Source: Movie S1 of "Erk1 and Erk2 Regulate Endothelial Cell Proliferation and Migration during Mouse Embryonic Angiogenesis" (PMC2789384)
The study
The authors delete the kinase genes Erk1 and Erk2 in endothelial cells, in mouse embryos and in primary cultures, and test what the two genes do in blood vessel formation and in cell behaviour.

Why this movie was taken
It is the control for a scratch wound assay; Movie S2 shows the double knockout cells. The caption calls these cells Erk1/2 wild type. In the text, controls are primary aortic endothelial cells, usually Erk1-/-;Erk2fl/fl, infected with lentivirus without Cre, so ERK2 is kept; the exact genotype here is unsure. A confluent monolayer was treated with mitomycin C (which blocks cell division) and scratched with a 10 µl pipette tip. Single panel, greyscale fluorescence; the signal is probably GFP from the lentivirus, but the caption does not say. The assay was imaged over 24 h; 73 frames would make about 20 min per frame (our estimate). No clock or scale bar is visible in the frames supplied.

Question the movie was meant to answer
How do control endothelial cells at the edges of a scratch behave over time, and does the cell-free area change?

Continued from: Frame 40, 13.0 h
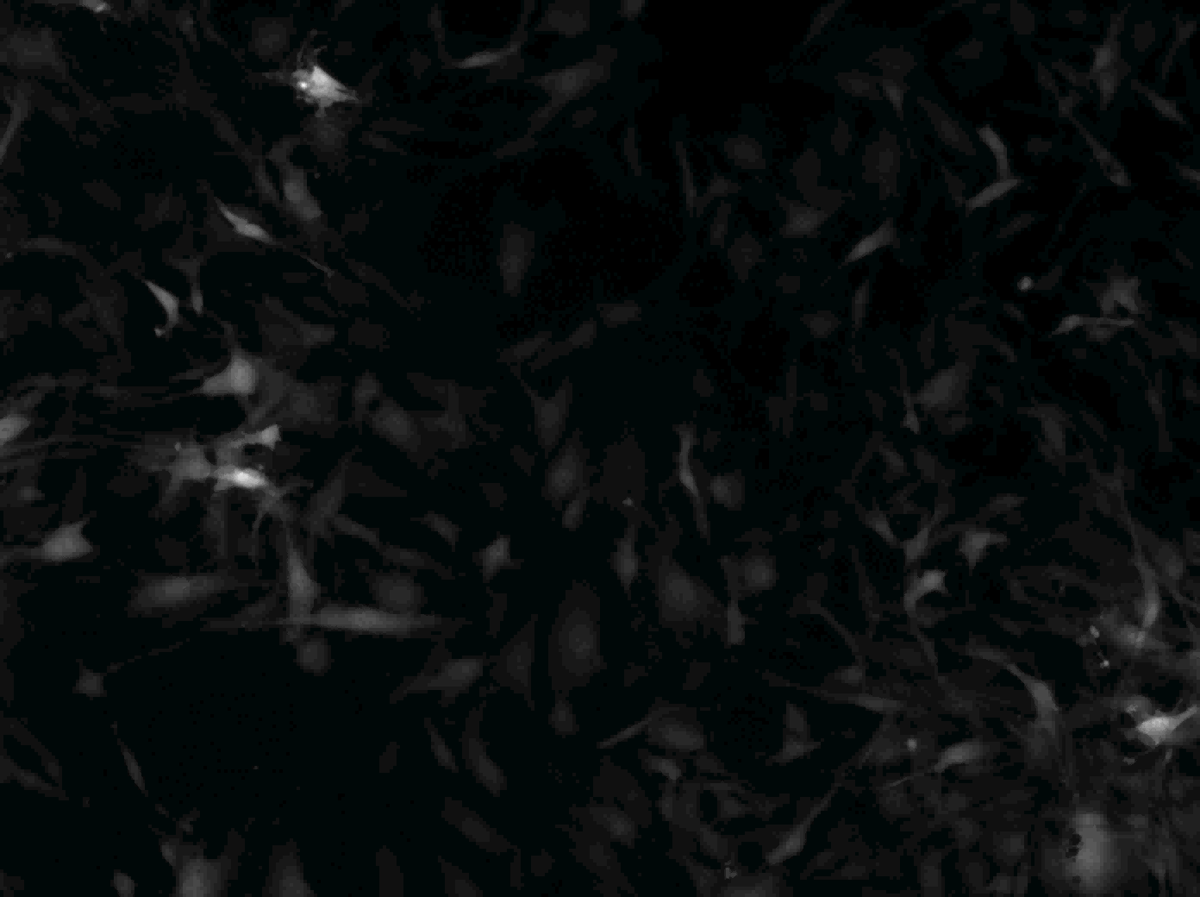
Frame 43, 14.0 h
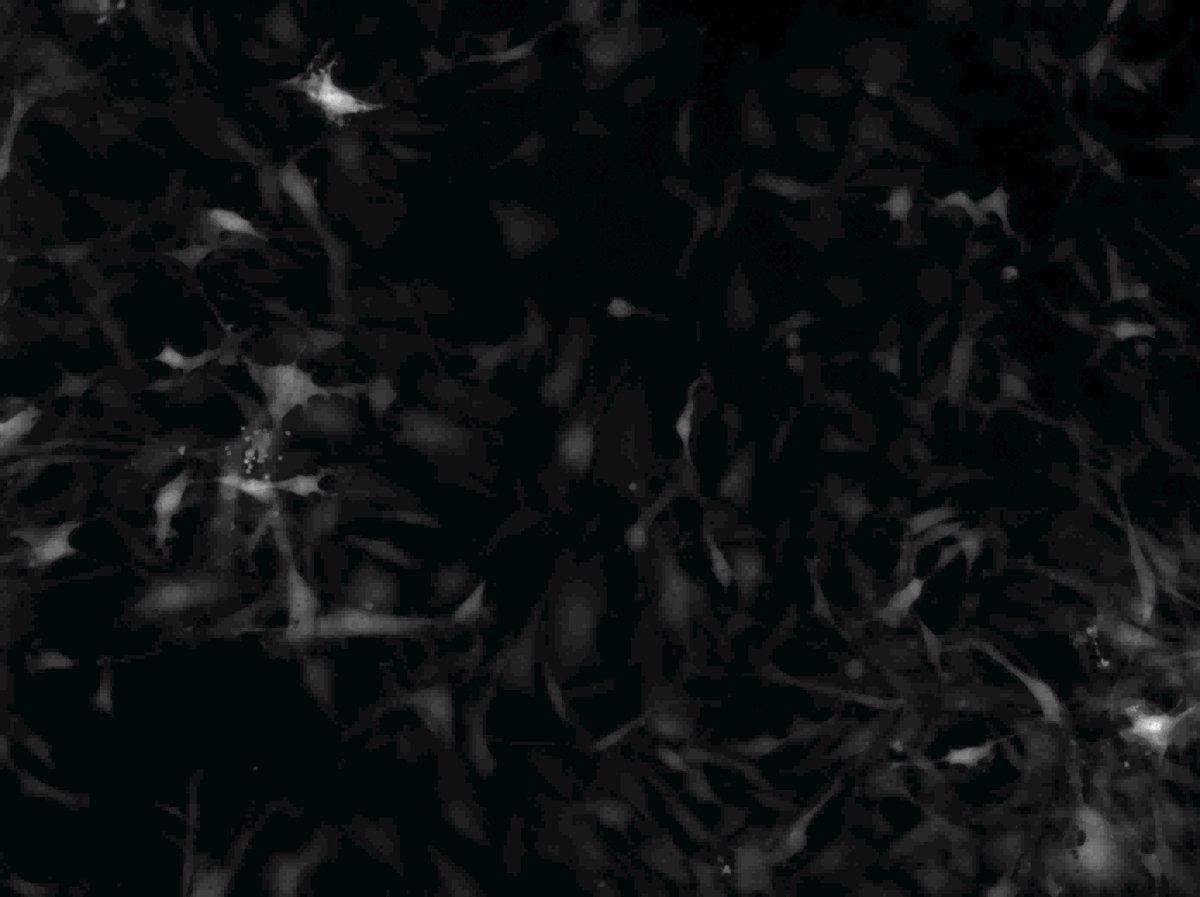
A cell in the bright cluster now breaks apart, so the repairing sheet is losing cells as well as rearranging. It is the bright cell that was compact from the moment of the scratch and turned ragged around 11 h; it holds together until 13.7 h, then gives way by 14.0 h to a spray of small bright particles. Such abrupt fragmentation fits apoptosis. Its long failure to spread suggests earlier damage, perhaps from the scrape, strong viral expression, mitomycin C or other culture stress.

Its neighbours stay active: one narrows into a spindle and separates, while the spread cell above shifts toward the wound and puts out several processes. Farther up, one spindle withdraws its long process as the cell beside it extends another.

Across the wound, a different pair of spindles touch; one rounds by 13.3 h and is angular again by 13.7 h. Only two cells are there before and after, so brief loosening fits better than division. Lower on that side, a compact oval cell at 13.7 h is two small bodies at 14.0 h, a possible division. A spindle and new processes enter the lower bare area, but it remains largely open.

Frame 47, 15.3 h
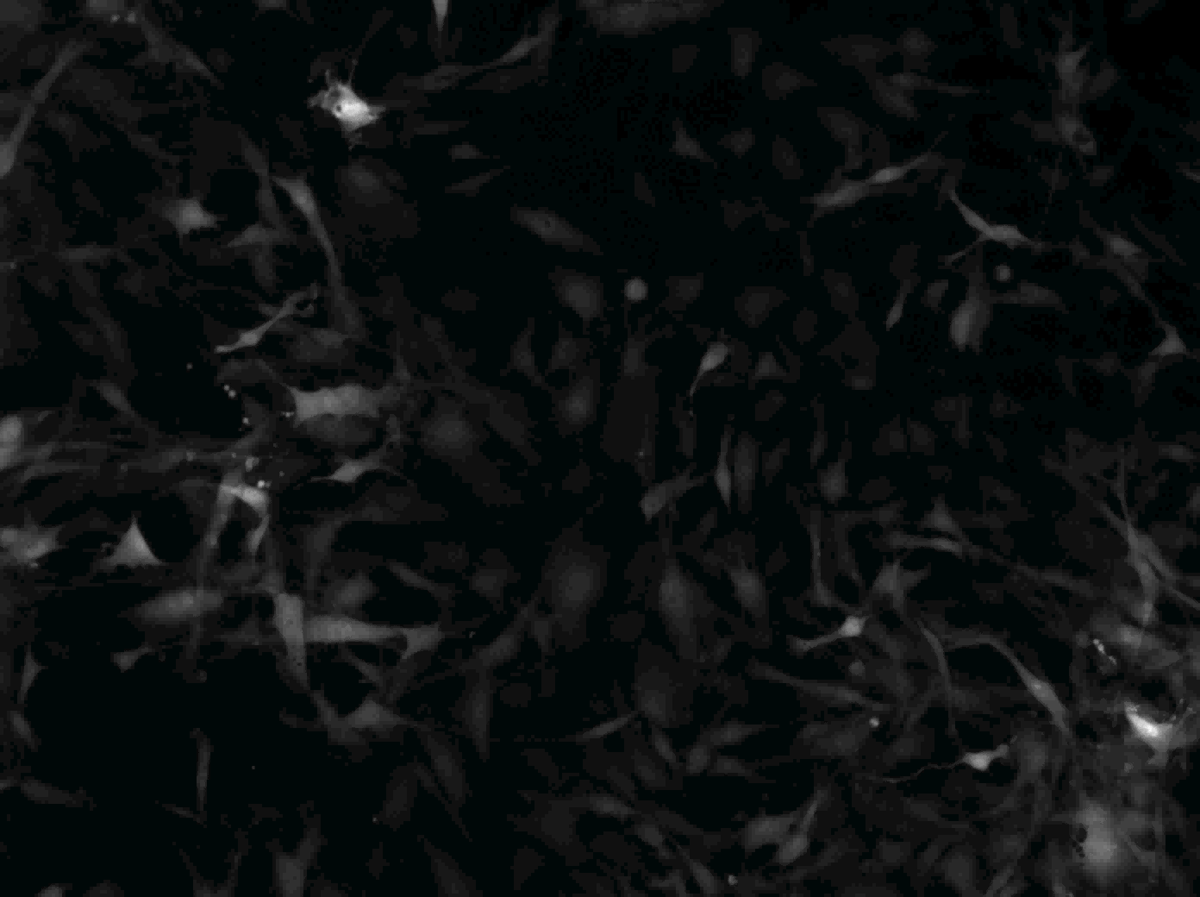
The dying cell's remains disperse while its living neighbours rearrange around them. The fragments stay clumped through 14.7 h, then thin out and form small strings beside the site. This supports the cell death inferred earlier; neighbours may be carrying or engulfing some pieces, as endothelial cells can elsewhere, but fragments could also wash away. One neighbour pulls free by 14.3 h and crawls toward the wound as a spindle, while the spread cell above widens in the same direction. Another cell turns triangular and moves away, so death does not draw a coordinated closing response.

In the upper gap, a cell is round from 14.3 to 15.0 h, then puts out processes as apparently one angular cell. I see no daughter pair, so transient detachment or failed division fits better than completed division. A tailed mid-gap cell also rounds and remains so.

The lower bare area is still open, but a cell crawls steadily along its flank into it, and the blunt cell meeting the arch pushes downward.

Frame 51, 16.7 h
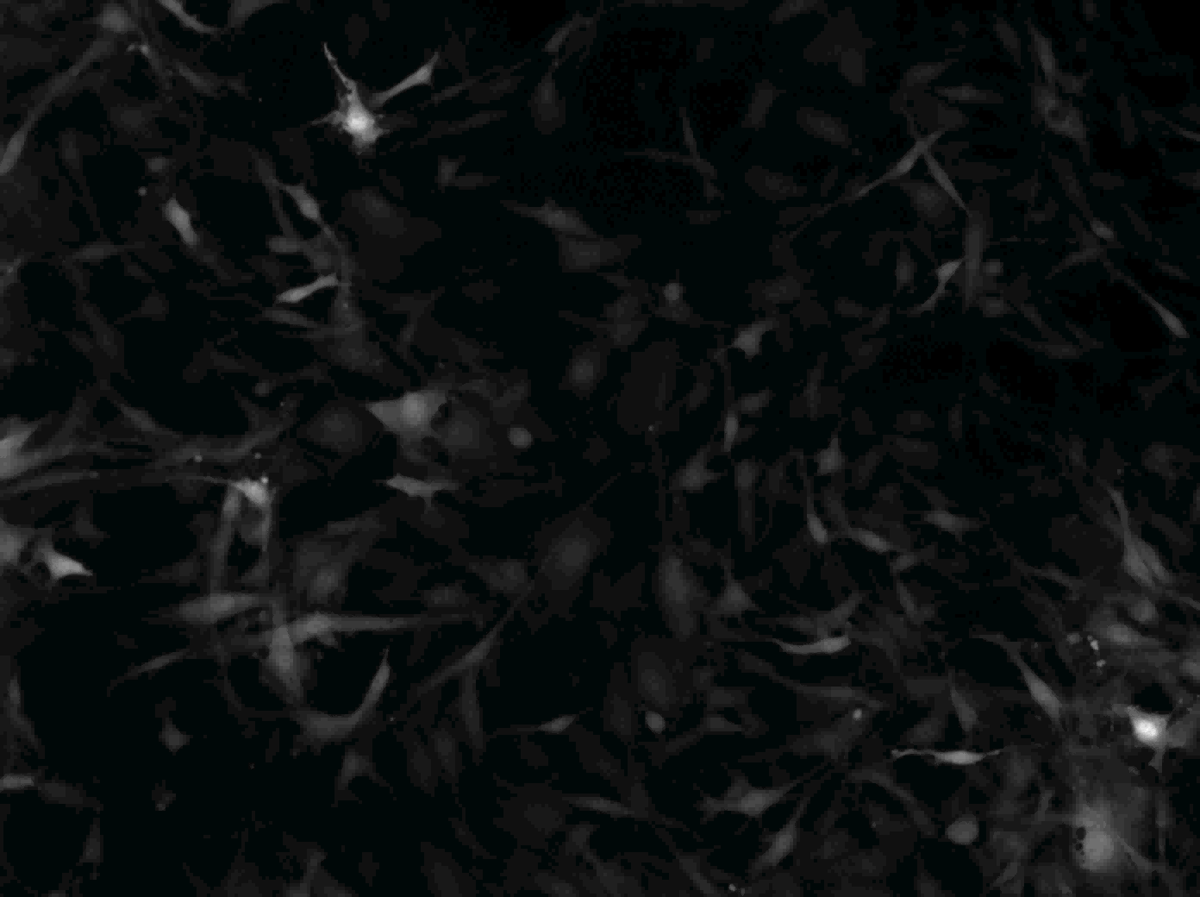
The wound is now remodelling more than closing, because neighbouring cells steer independently. The spread cell beside the death site and the smaller cell below it both crawl toward the former gap, the larger one tapering to a triangular body by 16.0 h. The once-triangular cell does the opposite: it becomes a spindle by 15.7 h, crawls back to its sheet and contracts beside other cells by 16.7 h. Above them, another spindle draws in its rear, shortens by 16.3 h, then elongates again farther along, fitting cycles of adhesion, contraction and rear release.

Fewer death fragments remain, several still on the bright neighbour, which favours adhesion or uptake over washout for those.

Division also continues. The mid-gap cell that was round at 15.3 h is two bodies by 15.7 h, and they move apart and lengthen by 16.0 h, so its rounding was mitotic. Near the arched cell, a faint round body at 16.0 h is two touching bodies at 16.3 h, probably another division. Isolated round cells elsewhere may be mitotic or detaching. The lower bare area stays open, so motility alone does not ensure filling.

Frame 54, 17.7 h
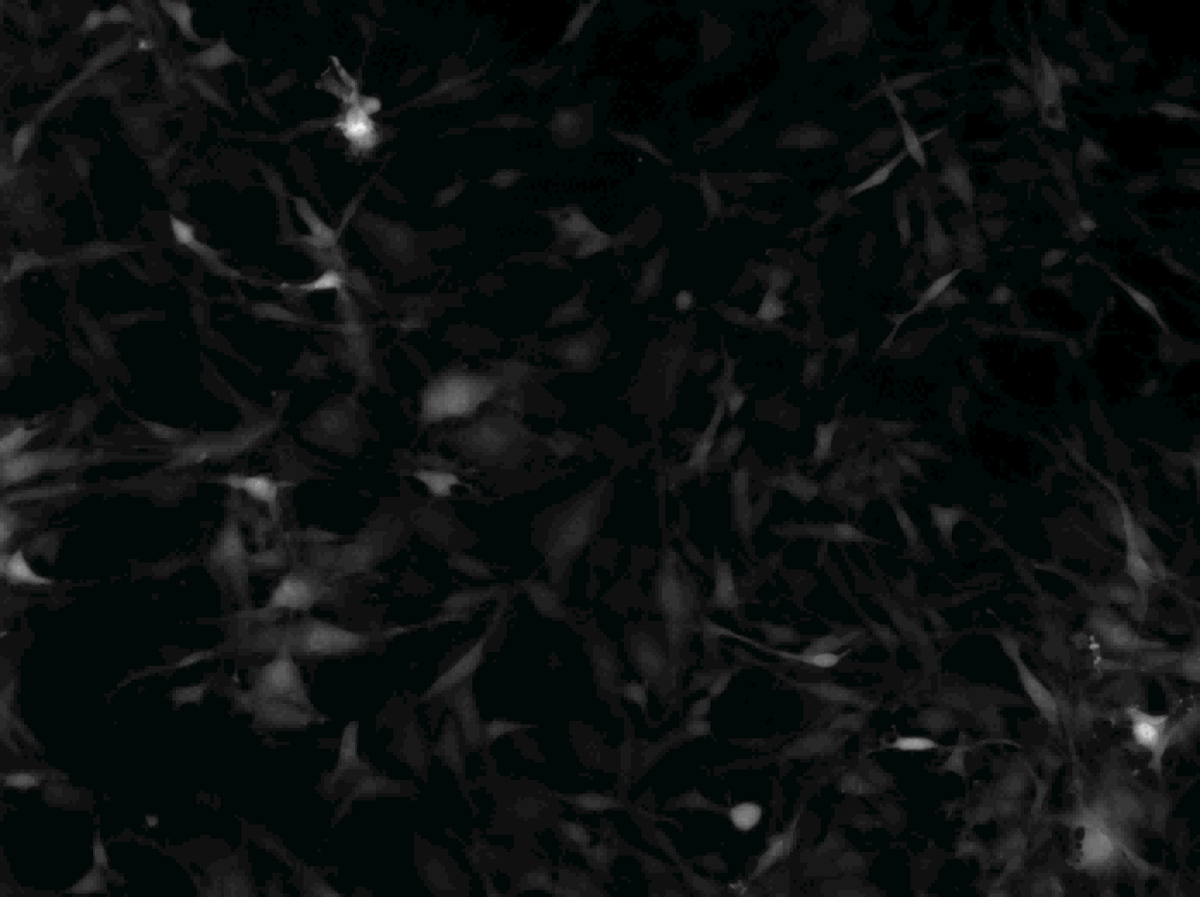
Contraction followed by renewed extension now dominates, with each cell still choosing its own direction. At the arch, a bright curved cell draws in its upper end by 17.0 h and shortens beside a dimmer body that stays under the blunt cell. It then moves down and lengthens again by 17.7 h beside the lower bare area. This fits adhesion release, actomyosin contraction and a new protrusion; that area is still largely open.

In the sheet, a spread spindle apparently becomes a compact body by 17.3 h, then turns angular nearer the wound. No daughter pair appears, so contraction during migration fits better than division. Division does occur beside the large cell from the death site: a dim cell, elongated an hour earlier and round at 16.7 h, is two bodies at 17.0 h, which then flatten. The large cell itself pulls in its pointed rear and keeps crawling toward the opposite side, while the once-triangular cell continues back. Few fragments remain, through dispersal or uptake.

A bright sphere first appears at 17.7 h on the opposite side; mitotic rounding and detachment are both possible.

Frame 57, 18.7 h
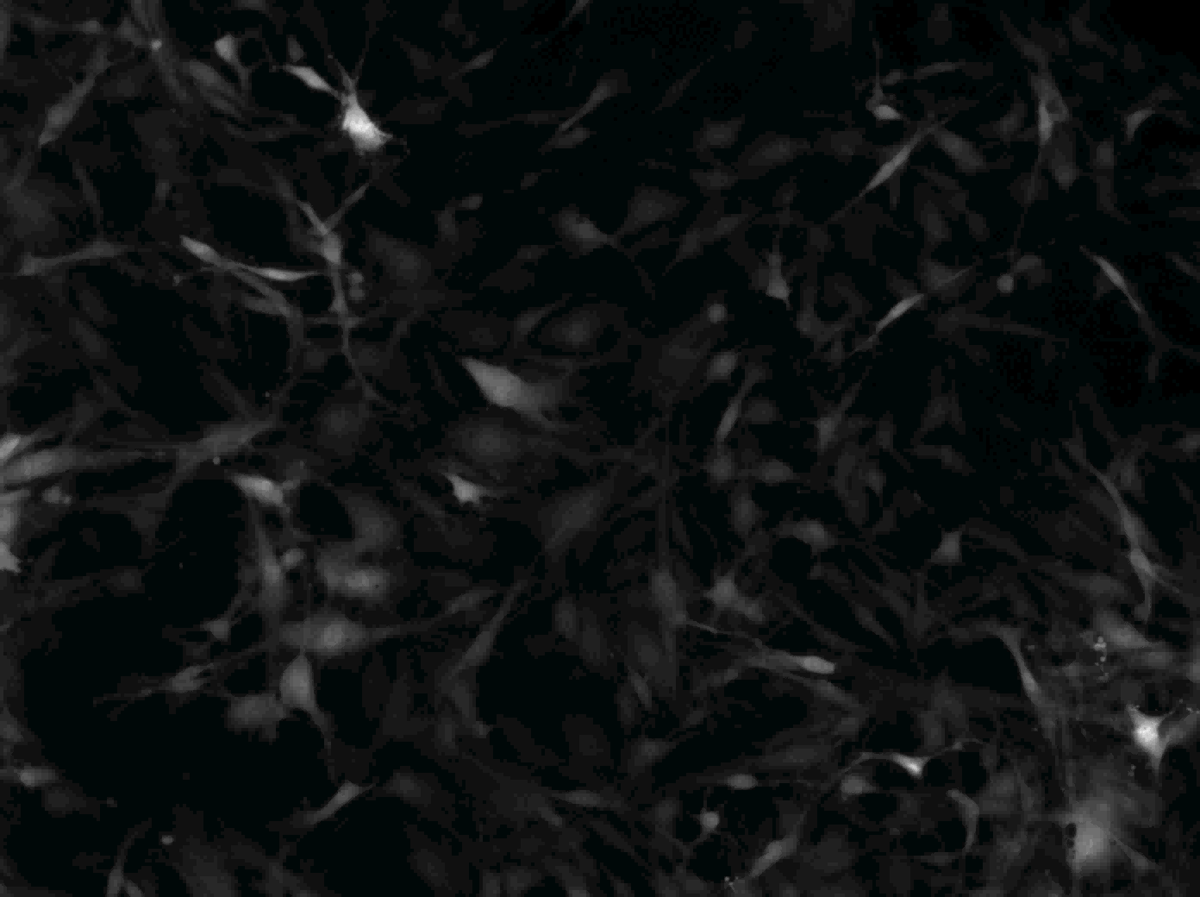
Cell division is still under way late in repair. The bright sphere I left undecided on the opposite side is two round bodies by 18.0 h; they separate by 18.3 h, and one regains processes while the other lengthens. Mitotic rounding, cytokinesis and respreading explain this better than detachment. Probable further pairs appear beside an upper spindle at 18.3 h and beside a branched cell in the sheet at 18.7 h, though their parents are harder to trace. A round mid-gap cell stays single throughout, so mitotic arrest or weak adhesion remains possible there.

Migration continues alongside. The large cell from the death site keeps crawling toward the opposite side, and by 18.7 h has a tapered rear behind a broad, dim front, probably a lamellipodium. The smaller cell below follows the same way. A third cell shifts similarly and spreads, while bare spaces persist or open among nearby cells, so movement redistributes coverage as well as adding it.

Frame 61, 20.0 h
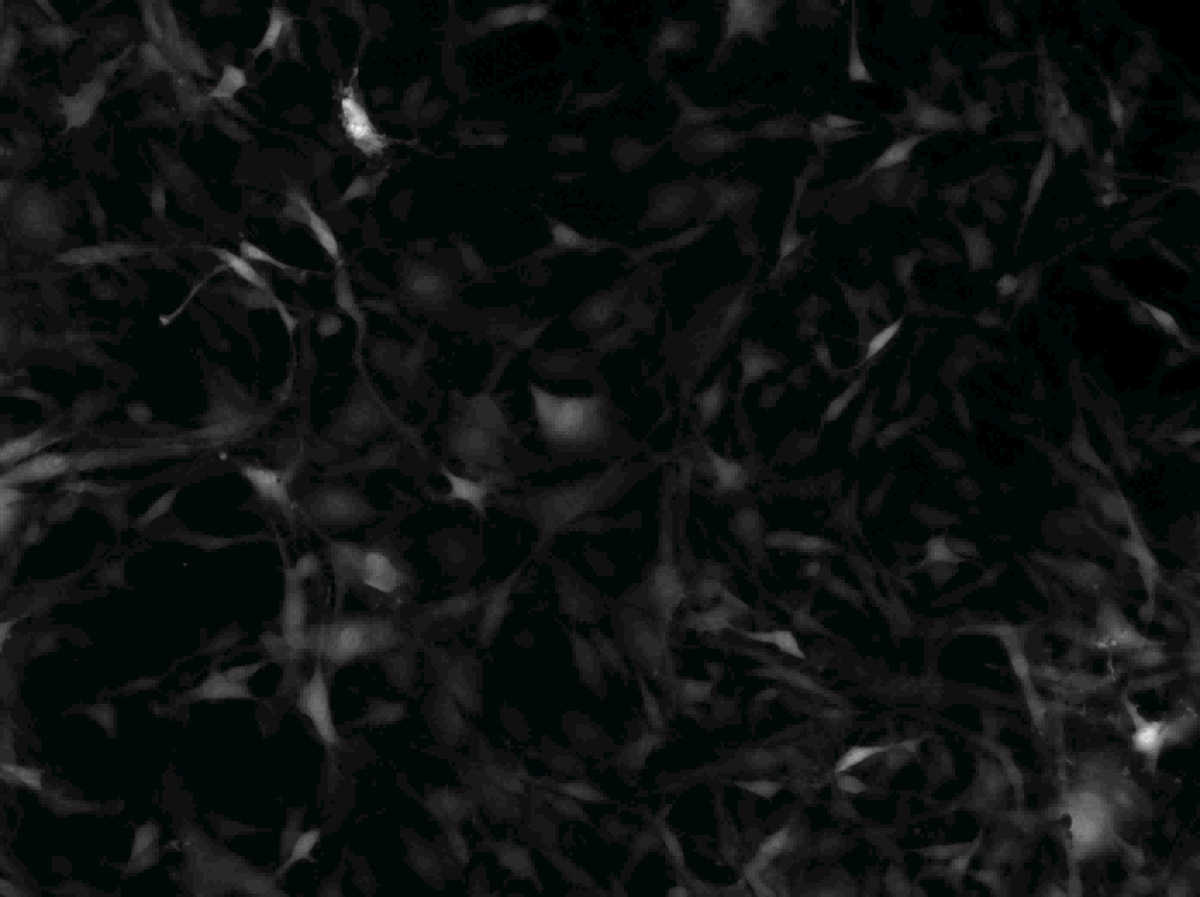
The repairing cells now exchange anchor points rather than advance together. The large cell from the death site lengthens and forks at its front by 19.0 h, then frees its pointed rear by 19.3 h, leaving a blunt end. Its body shifts inward and broadens, with a concave trailing edge by 20.0 h, probably actomyosin tension between remaining adhesions. The smaller cell below stays nearly in place, although its short processes keep changing, so protrusion alone does not move the body.

The branched cell in the sheet loses its branches and polarises into a spindle. Its long process creeps forward, then reaches this smaller cell by 20.0 h; a stable junction is not established. I can no longer follow the round pair beside it, so that division remains unconfirmed.

A thin process now crosses the bare space above the lower bare area, and a spindle at that area's flank spreads into a triangle. Much substrate stays uncovered: reaching across a space is not filling it.

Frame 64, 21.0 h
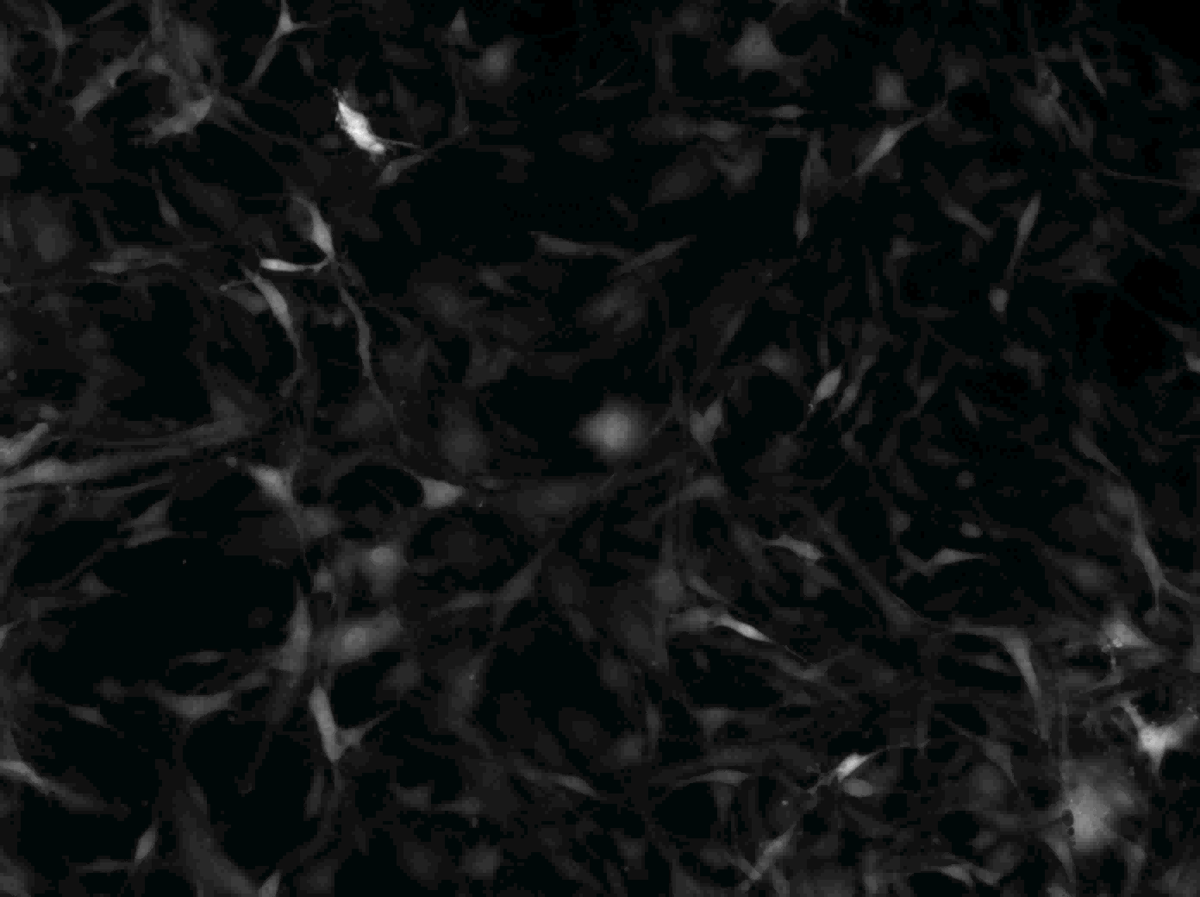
Contraction now outweighs advance as cells let go of anchor points. The large cell from the death site still has a concave edge and one sharp corner at 20.3 h, but loses that corner by 20.7 h and becomes compact by 21.0 h. This supports actomyosin tension: once an adhesion fails, the body recoils. Rounding before division or detachment remains possible.

The smaller cell shifts back toward the spindle that reached it, and its rim curves around a bare space. Yet the spindle's process shortens or thins until I cannot see contact, so a stable junction looks less likely. Behind it, another cell withdraws a long curved process, while its neighbour swings round to touch the spindle.

Between these processes, a round body becomes two small bodies by 20.3 h. They do not respread, so division and fragmentation are both possible. On the opposite side, an elongated cell rounds at 20.3 h, is an equal pair at 20.7 h and begins to flatten at 21.0 h, a clearer division.

The lower bare area is filling slowly: the flanking triangular cell extends a new process and a broad, dim cell pushes in from the far end, so signal now covers over two-fifths of it.

